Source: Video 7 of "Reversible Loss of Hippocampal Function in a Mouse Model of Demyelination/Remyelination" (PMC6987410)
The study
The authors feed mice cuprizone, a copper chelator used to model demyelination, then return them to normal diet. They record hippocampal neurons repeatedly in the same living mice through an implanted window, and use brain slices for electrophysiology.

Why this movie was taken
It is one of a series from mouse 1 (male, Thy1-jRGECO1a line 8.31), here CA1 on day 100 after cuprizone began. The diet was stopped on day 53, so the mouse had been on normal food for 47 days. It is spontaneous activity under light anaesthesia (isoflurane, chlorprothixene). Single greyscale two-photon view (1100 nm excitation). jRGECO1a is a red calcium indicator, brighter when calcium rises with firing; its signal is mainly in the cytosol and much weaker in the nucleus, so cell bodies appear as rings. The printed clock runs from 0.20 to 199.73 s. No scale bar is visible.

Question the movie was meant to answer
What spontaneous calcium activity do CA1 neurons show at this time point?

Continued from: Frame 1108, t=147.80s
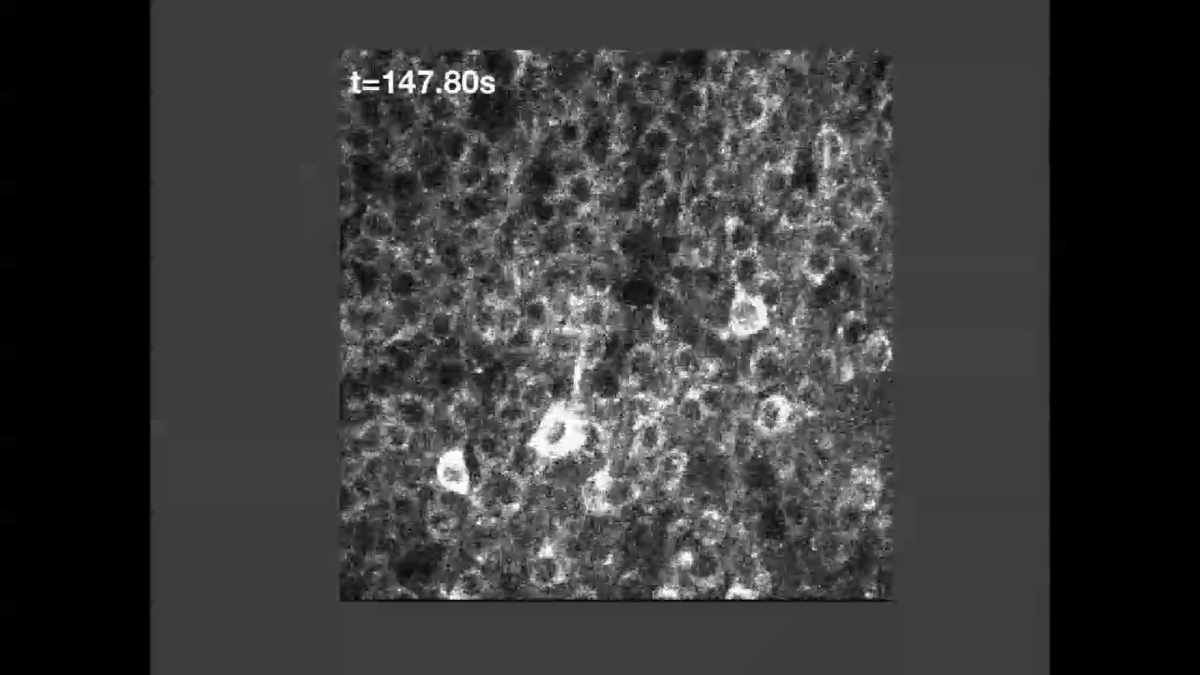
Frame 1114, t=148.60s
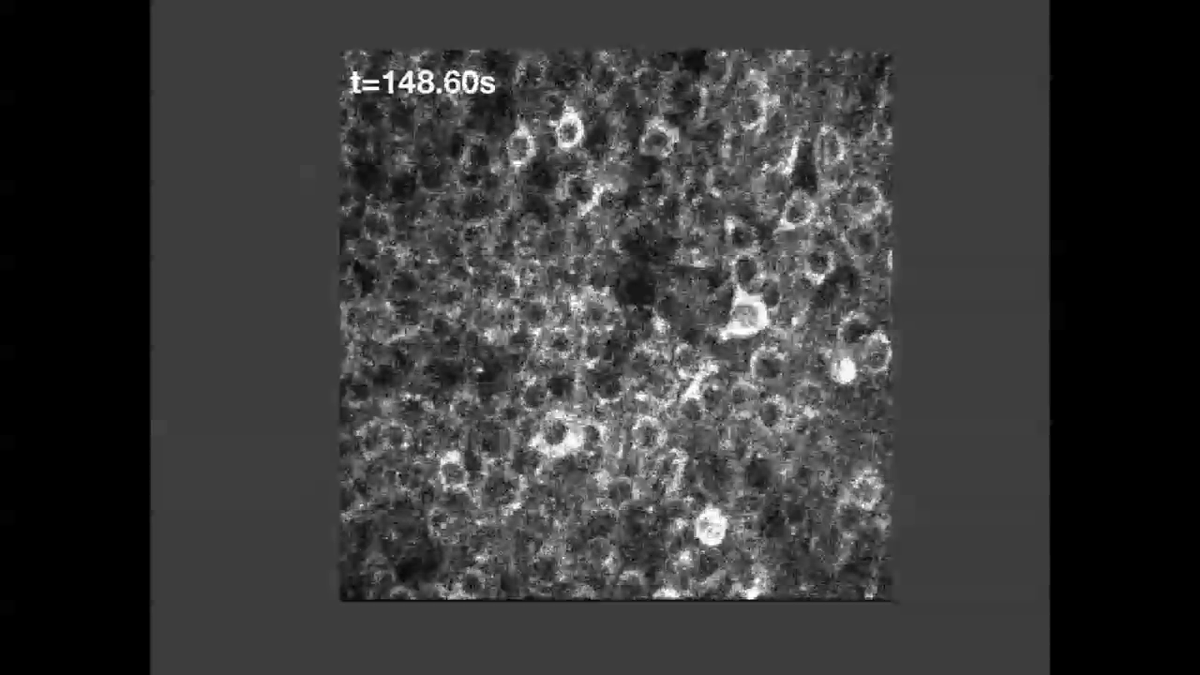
CA1 neurons fire in a staggered sequence here, several cells within a second but not in step. The large soma and its smaller neighbour, both strongly lit at 147.80 s, have largely faded by 148.20 s, as has most of the large cell's process, so their spiking has probably stopped and calcium is being cleared. The third cell, beside the vascular gap, instead doubles its excess signal to nearly solid at 148.20 s and has lost half of that by 148.60 s. The apparent trio at 147.80 s therefore combined falling and rising transients, which weakens the idea of one simultaneous volley.

Another neuron lights up at 148.20 s and is already fading at 148.60 s, when three somata in a loose group and a distant, almost filled one brighten. A small compact body near the field edge rises more gradually; it may be a soma cut off-centre or a dendrite. A slower wave of shared excitation under anaesthesia could stagger recruitment like this, but independent bursts remain possible.

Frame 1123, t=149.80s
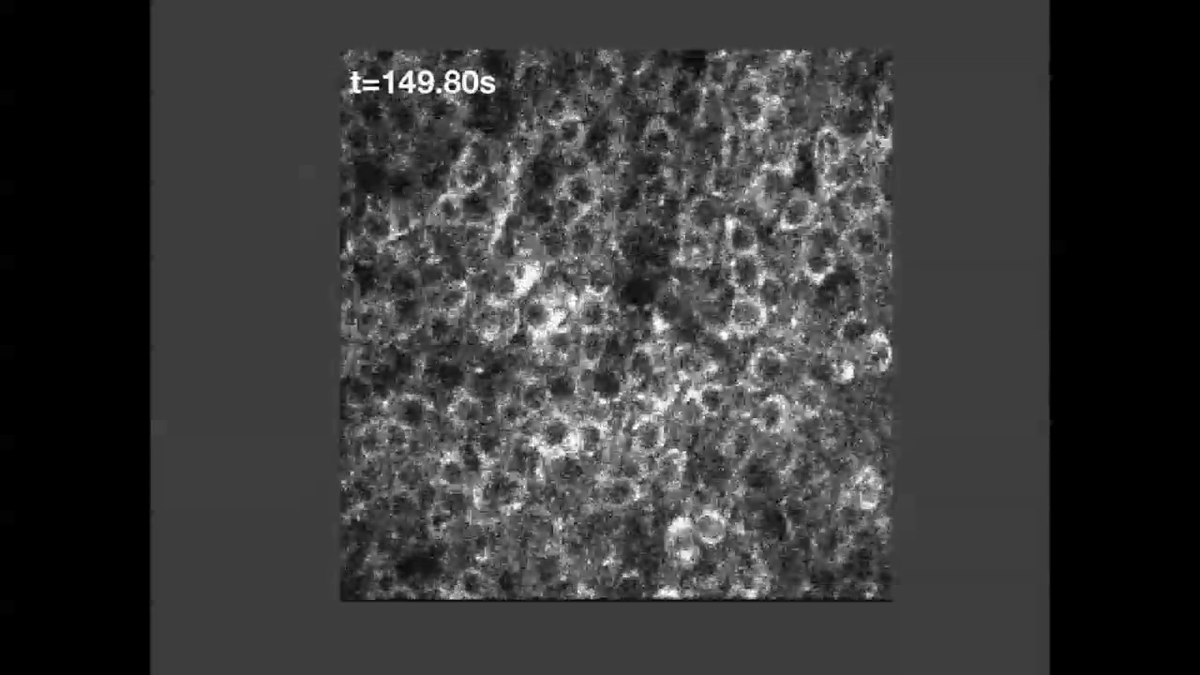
CA1 keeps passing activity between cells, as one set of calcium transients ends and another begins within about a second. The soma beside the vascular gap has dimmed strongly by 149.00 s, and the loose group of somata fades over 149.00 to 149.40 s. The distant, almost filled cell stays bright at 149.00 s but is a ring with a dark nucleus by 149.40 s, so its filled look was a strong transient. Its close neighbour is lit at 149.80 s, after this cell has largely recovered, so the two are close in space but not in step.

Two other somata brighten modestly at 149.40 s and fade by 149.80 s. A long process, faint at 149.40 s, is then clearly lit, probably a dendrite, while a compact body and a nearby soma brighten below its end. They could be one active neuron, but no continuous link is visible. A staggered excitatory wave still fits, as do independent bursts. The compact body near the field edge also fades, favouring a calcium transient over high expression.

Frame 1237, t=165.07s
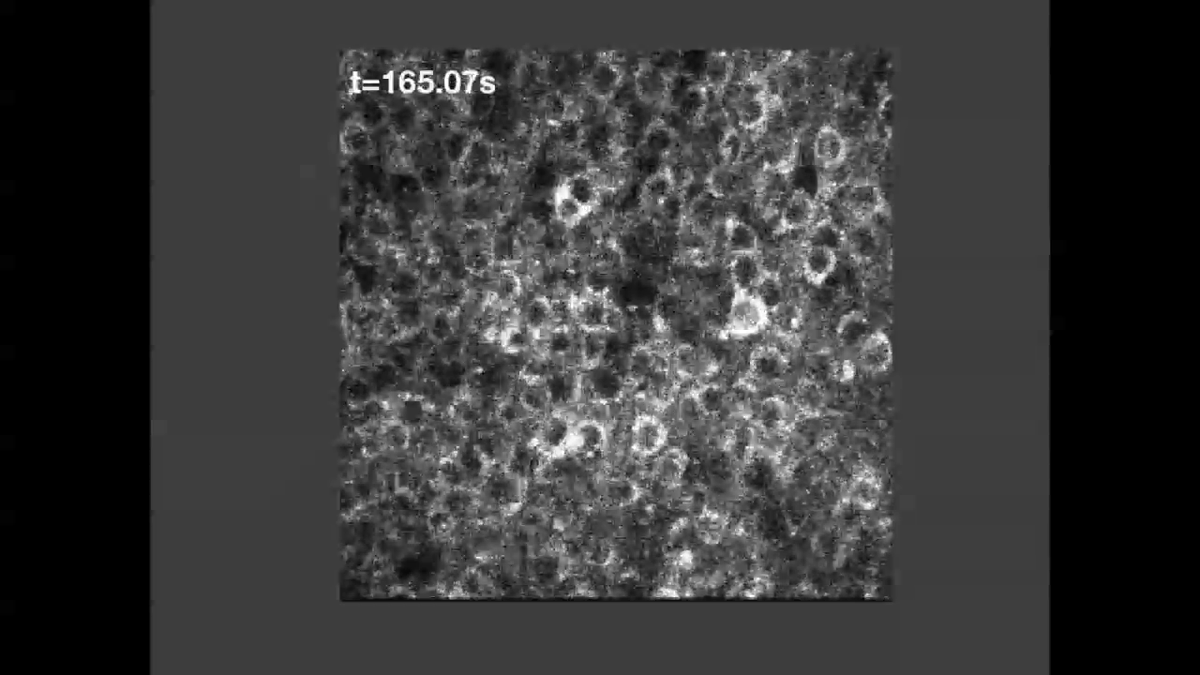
CA1 does not settle after the dense sequence near 148 s; small groups keep replacing one another at a slightly higher than usual pace. The long process and compact body lit at 149.80 s have faded by 150.6 s, when the soma that was brightest at 0.20 s lights with a long process below it. A large soma to one side of the vascular gap brightens at 152.20 s, is back at baseline within a second and is lit again at 165.07 s, probably from a second burst after its calcium was cleared. One of two touching neurons is active at about 154.6 and again at 165.07 s, while the large soma is active with it only at the later moment, which argues against a fixed partnership.

The strongest transient comes in between: near 155.4 to 155.8 s a soma that had been a dim ring becomes almost solid and falls to under half within 0.4 s, while a gap-side neuron and several other cells overlap with it. An edge cell follows at 159.80 s, just after one of the persistently bright pair flares at its margin. At 160.7 to 162.7 s another cluster appears, including a gap-side soma and several small wedge-shaped bodies, probably dendrite bases or somata grazed by the imaging plane. No layer-wide event appears.

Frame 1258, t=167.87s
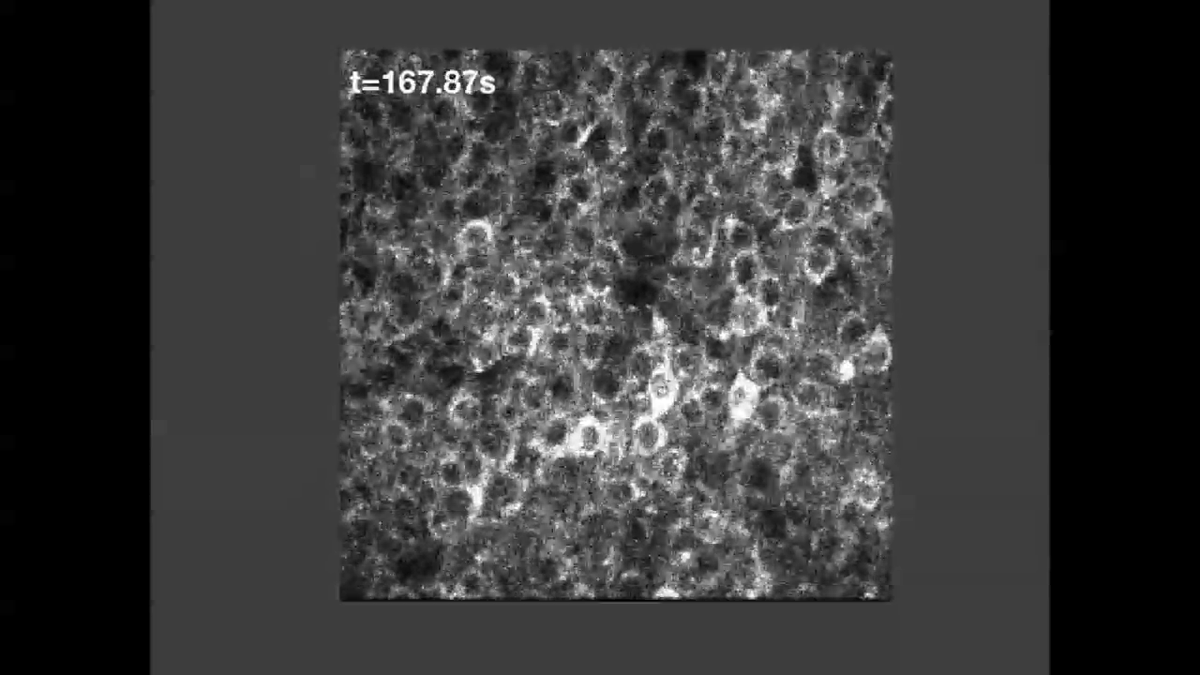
CA1 neurons pass from one set of calcium transients to another here, and one cell below the vascular gap probably bursts twice within two seconds. The large soma lit at 165.07 s fades to a modest ring by 165.87 s, while the touching pair stays bright through 165.47 s and is mostly dim by 166.27 s. Their spiking has probably stopped and calcium is being cleared.

As they fade, the soma below the gap lights at 166.27 s, dims by 167.07 s and is strongly lit again at 167.87 s. Its apparent dendrite is already bright at 167.47 s, when the soma is only partly lit. A thin process has more membrane for its volume, so its calcium can rise faster for the same spikes; local dendritic input is another possibility.

A distant soma peaks at 167.47 s and is fading by 167.87 s, just as a neighbour of the twice-active cell becomes nearly solid. This cluster is overlapping but staggered, so shared excitation is plausible without strict synchrony.

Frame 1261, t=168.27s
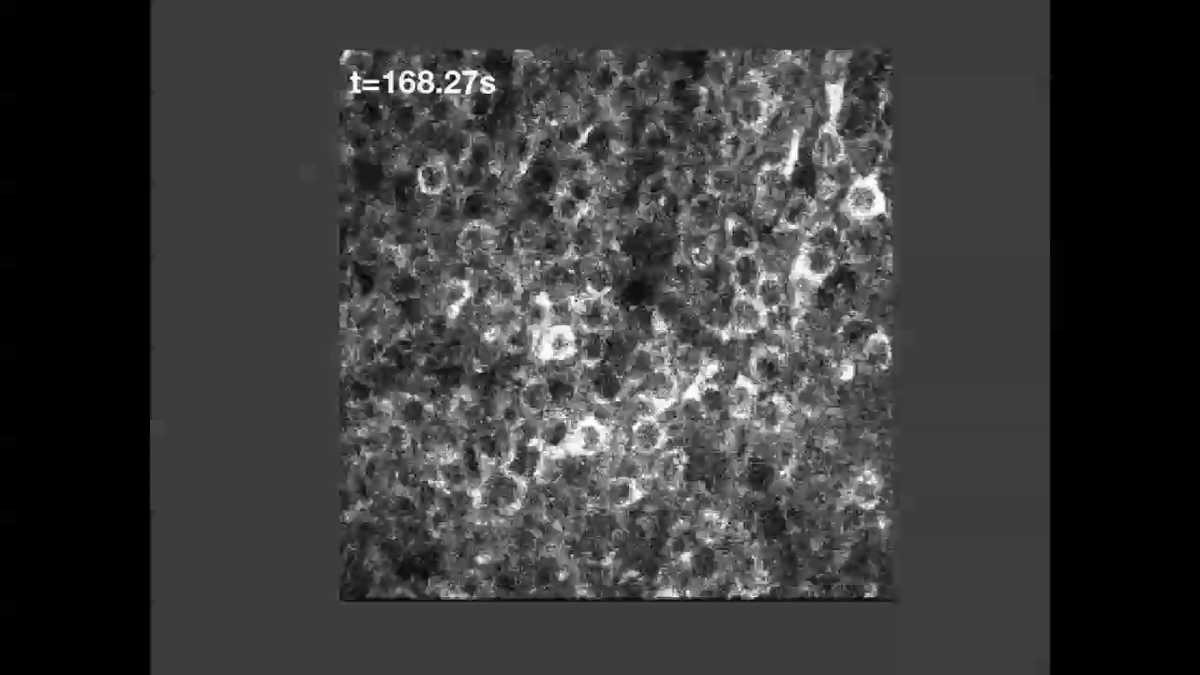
CA1 hands its activity to a largely new set of neurons within 0.4 s, at the moment when more of the layer is lit than at any earlier point, about 6% of the field by a fixed brightness threshold. The twice-active soma below the vascular gap and its nearly solid neighbour both fade strongly, leaving only a bright cap on the neighbour, so their spiking has probably stopped and calcium is being cleared. Meanwhile a soma on the other side of the gap lights up with a short process above it, and so does a distant soma near the field edge. Close to that edge cell, a thick process above a faint ring, a separate thin process and a patch beside another ring also brighten, probably dendrites of several recruited neurons.

An oblique process appears beside the fading soma, but its direction differs from that cell's earlier dendrite, so it probably belongs to another neuron. One soma below stays lit through the handover, and most rings remain dim and in place. Several cells rising together as others fall fits successive excitatory volleys reaching different subsets, though independent bursts could still overlap this way.

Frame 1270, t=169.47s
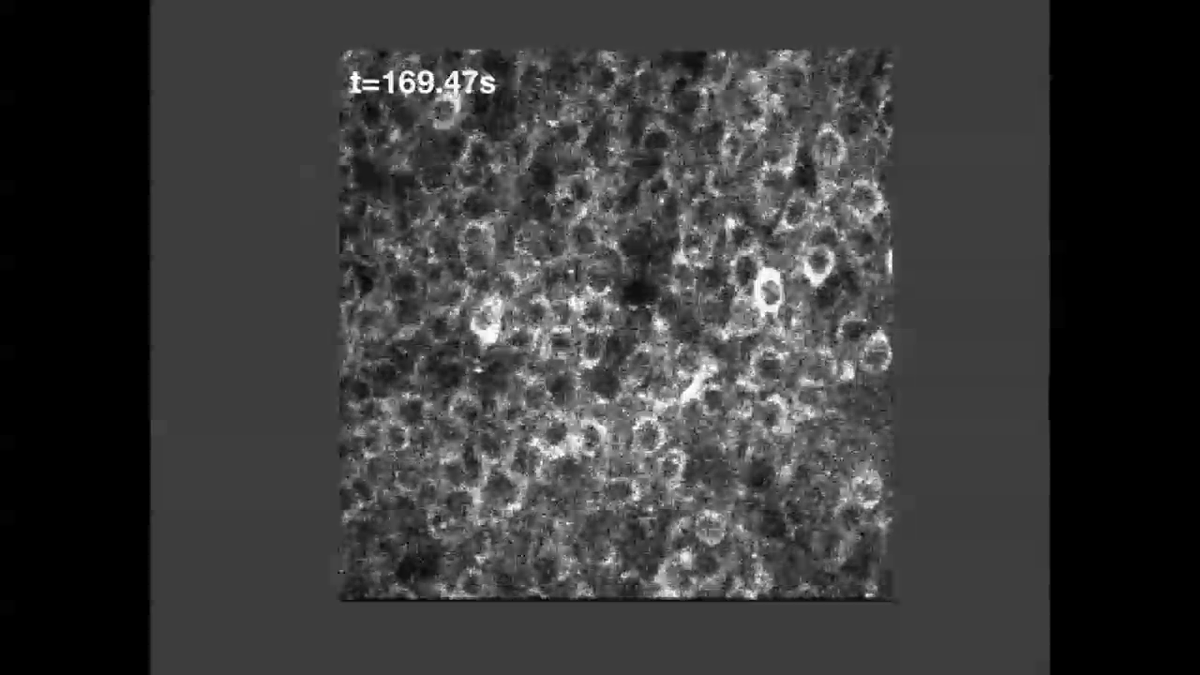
CA1 lets one active group fade and recruits another after a brief lull. The soma beside the vascular gap and the distant edge soma, both lit at 168.27 s, are already weaker at 168.67 s and modest rings by 169.07 s, as expected once spiking stops and calcium is cleared. The thin process near the edge cell outlasts the thicker one, so they probably belong to different neurons. At 169.07 s little is strongly lit except a small wedge beside the gap, perhaps a grazed soma or dendrite base.

By 169.47 s two somata on opposite sides of the gap are bright, each with a darker nucleus, while another nearby and one at the far margin rise more modestly. The oblique process has also dimmed and lit again without a bright soma attached, supporting a separate, repeatedly active dendrite. A lull followed by scattered recruitment could reflect slow excitability swings under anaesthesia, but one such cycle does not establish a rhythm.

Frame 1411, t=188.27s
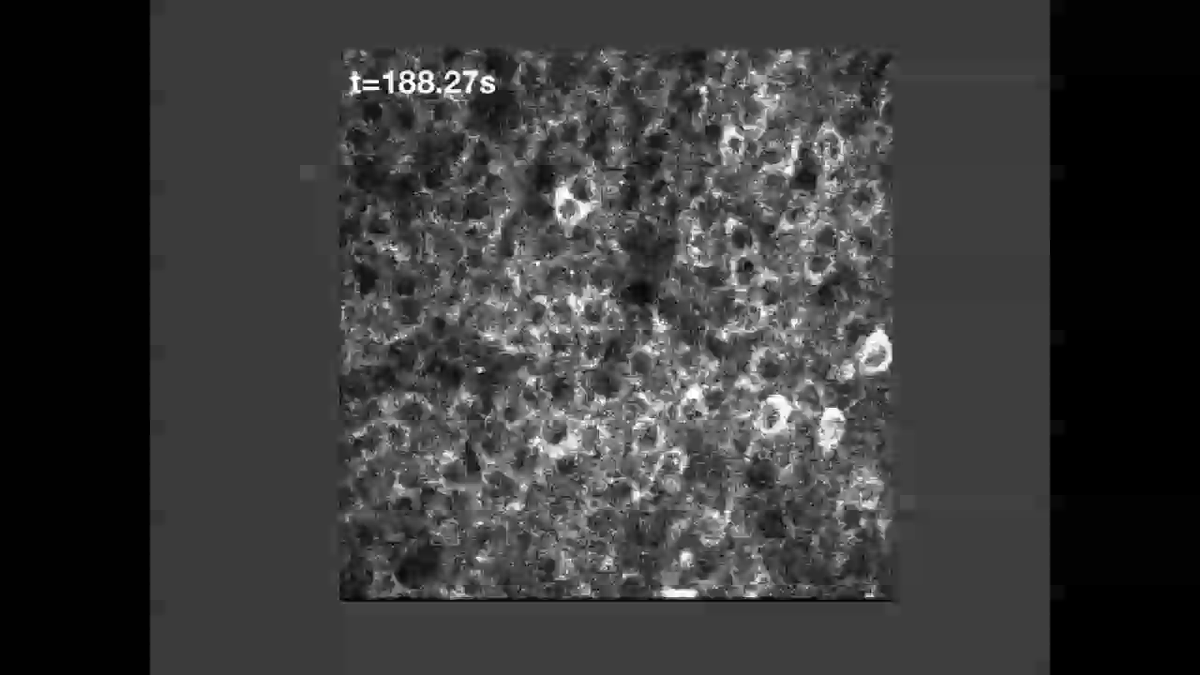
CA1 stays in its sparse, shifting mode, with neighbouring neurons firing at different moments and a small cluster active by 188.27 s. Beside the vascular gap, three closely placed neurons are bright at 169.47, 172.67 and 185.07 s respectively, each while the others are dim, so proximity alone does not lock their firing. The middle one first rises to about half strength around 171 s, then becomes almost filled at 172.67 s and is near baseline about a second later, fitting a weaker burst followed by a large one.

Two other neighbours do overlap at 177.87 s, and the soma that was brightest at 0.20 s fires just after them at 178.27 s. A long thin process is lit at 179.07 to 179.87 s while the ring at its end stays modest; at 181.87 s the process, that ring and a touching neighbour are bright together, and both cells have faded within about a second. The process could be the ring's dendrite, but it has been active many times without that soma, so a separate neuron passing close by remains more likely.

At 188.27 s three somata in one region are lit, one already bright at 185.07 s, plus one across the gap. Shared input is possible, but most of the layer stays dim.

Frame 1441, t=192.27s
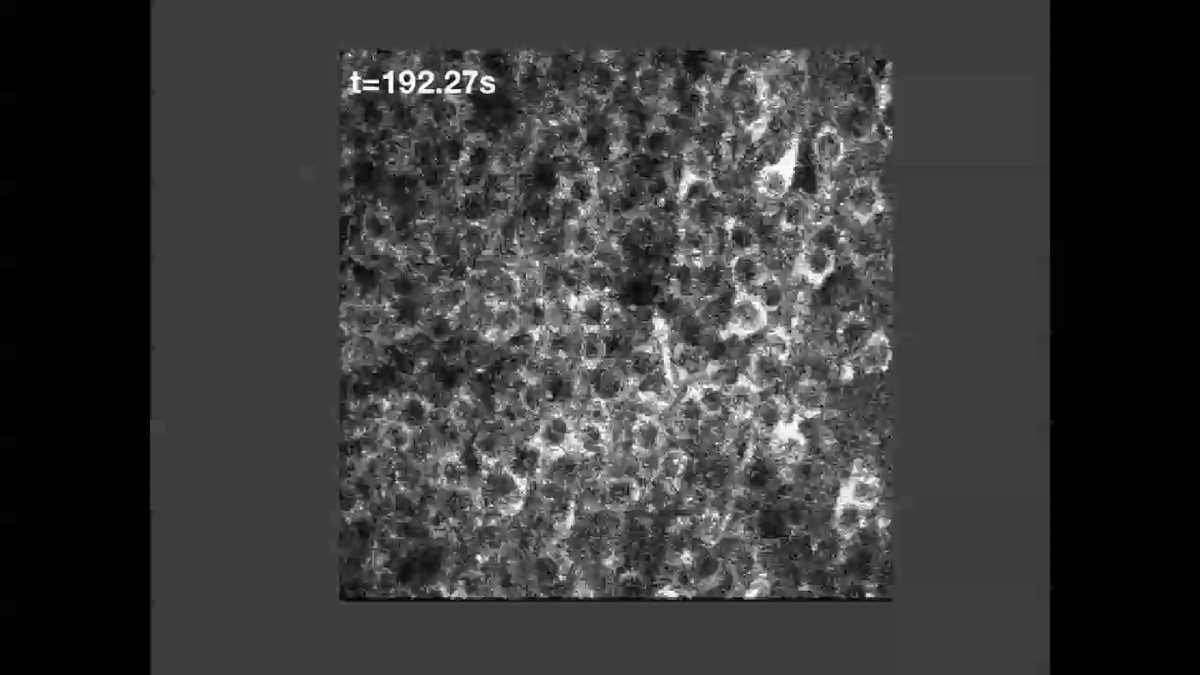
CA1 goes through another lull and then recruits a largely new set of neurons, while one cell probably bursts twice. The three clustered somata and the one across the vascular gap, bright at 188.27 s, are mostly modest rings by 189.07 s, so their spiking has probably stopped and calcium is being cleared. As they fade, the small wedge below the gap flares at 188.67 s.

A large soma to one side of the gap then brightens modestly at 189.47 s, sinks back by 191.07 s, becomes nearly solid at 191.47 s and is fading by 192.27 s. The second, larger transient probably reflects more spikes. Few other cells stand out at 190.27 and 191.07 s.

By 192.27 s a soma with a tapering process, probably its dendrite, is strongly lit, as are cells at the field edge and a compact patch. A long process also lights just below the wedge while the wedge itself barely changes. That process has tended to light with the soma below the gap, so it is more likely that neuron's dendrite, active here without clear somatic firing. Slow excitability swings under anaesthesia could produce this lull and return, but independent bursts remain possible.

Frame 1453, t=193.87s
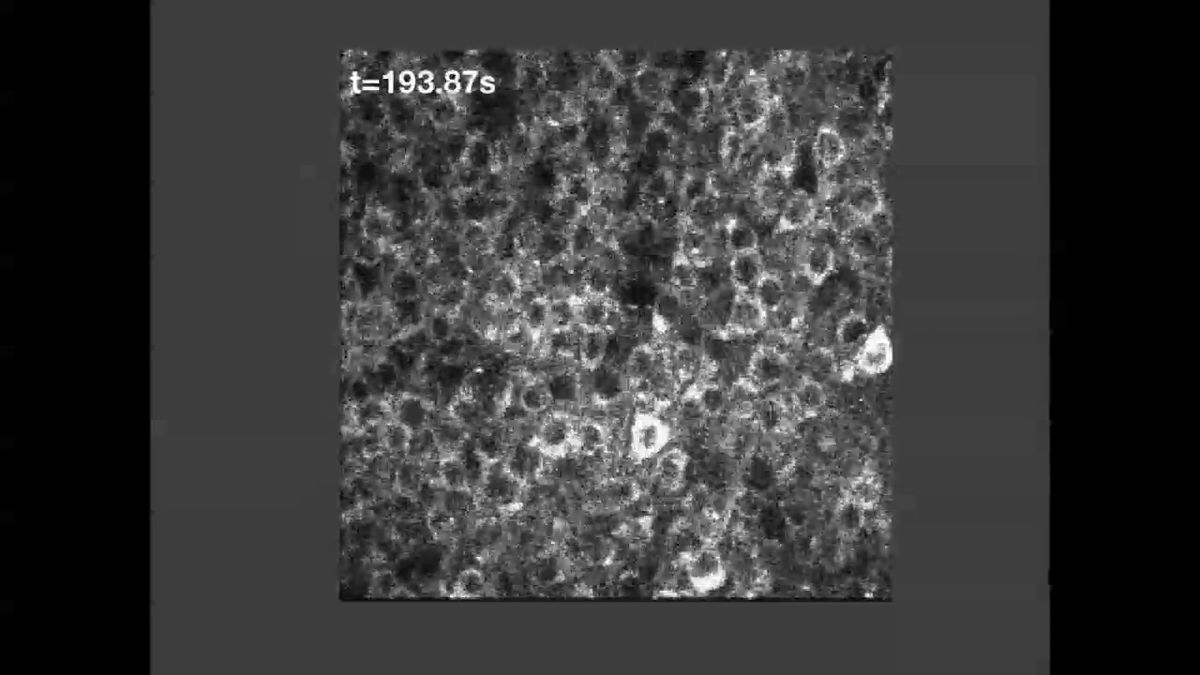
CA1 completes another handover: the group active at 192.27 s has mostly faded by 192.67 s, and three separated somata are strongly lit by 193.87 s. In between, activity is local. An oblique process and a curved one light at 192.67 s and weaken by 193.07 s, probably dendrites, and a soma beside the vascular gap flares with its process at 193.47 s, then drops by half within 0.4 s.

The final three are not fully in step. An edge soma and one at the lower margin are already rising at 193.47 s and strengthen by 193.87 s, probably from continued spiking, while the soma below the gap goes from a modest ring to strongly lit in that last step. Their darker centres remain visible, so the indicator stays mainly cytosolic. Shared excitation could recruit them, but most neighbours stay dim.

The small wedge keeps its brightness while the process below it fades, which again suggests that the two are separate structures.

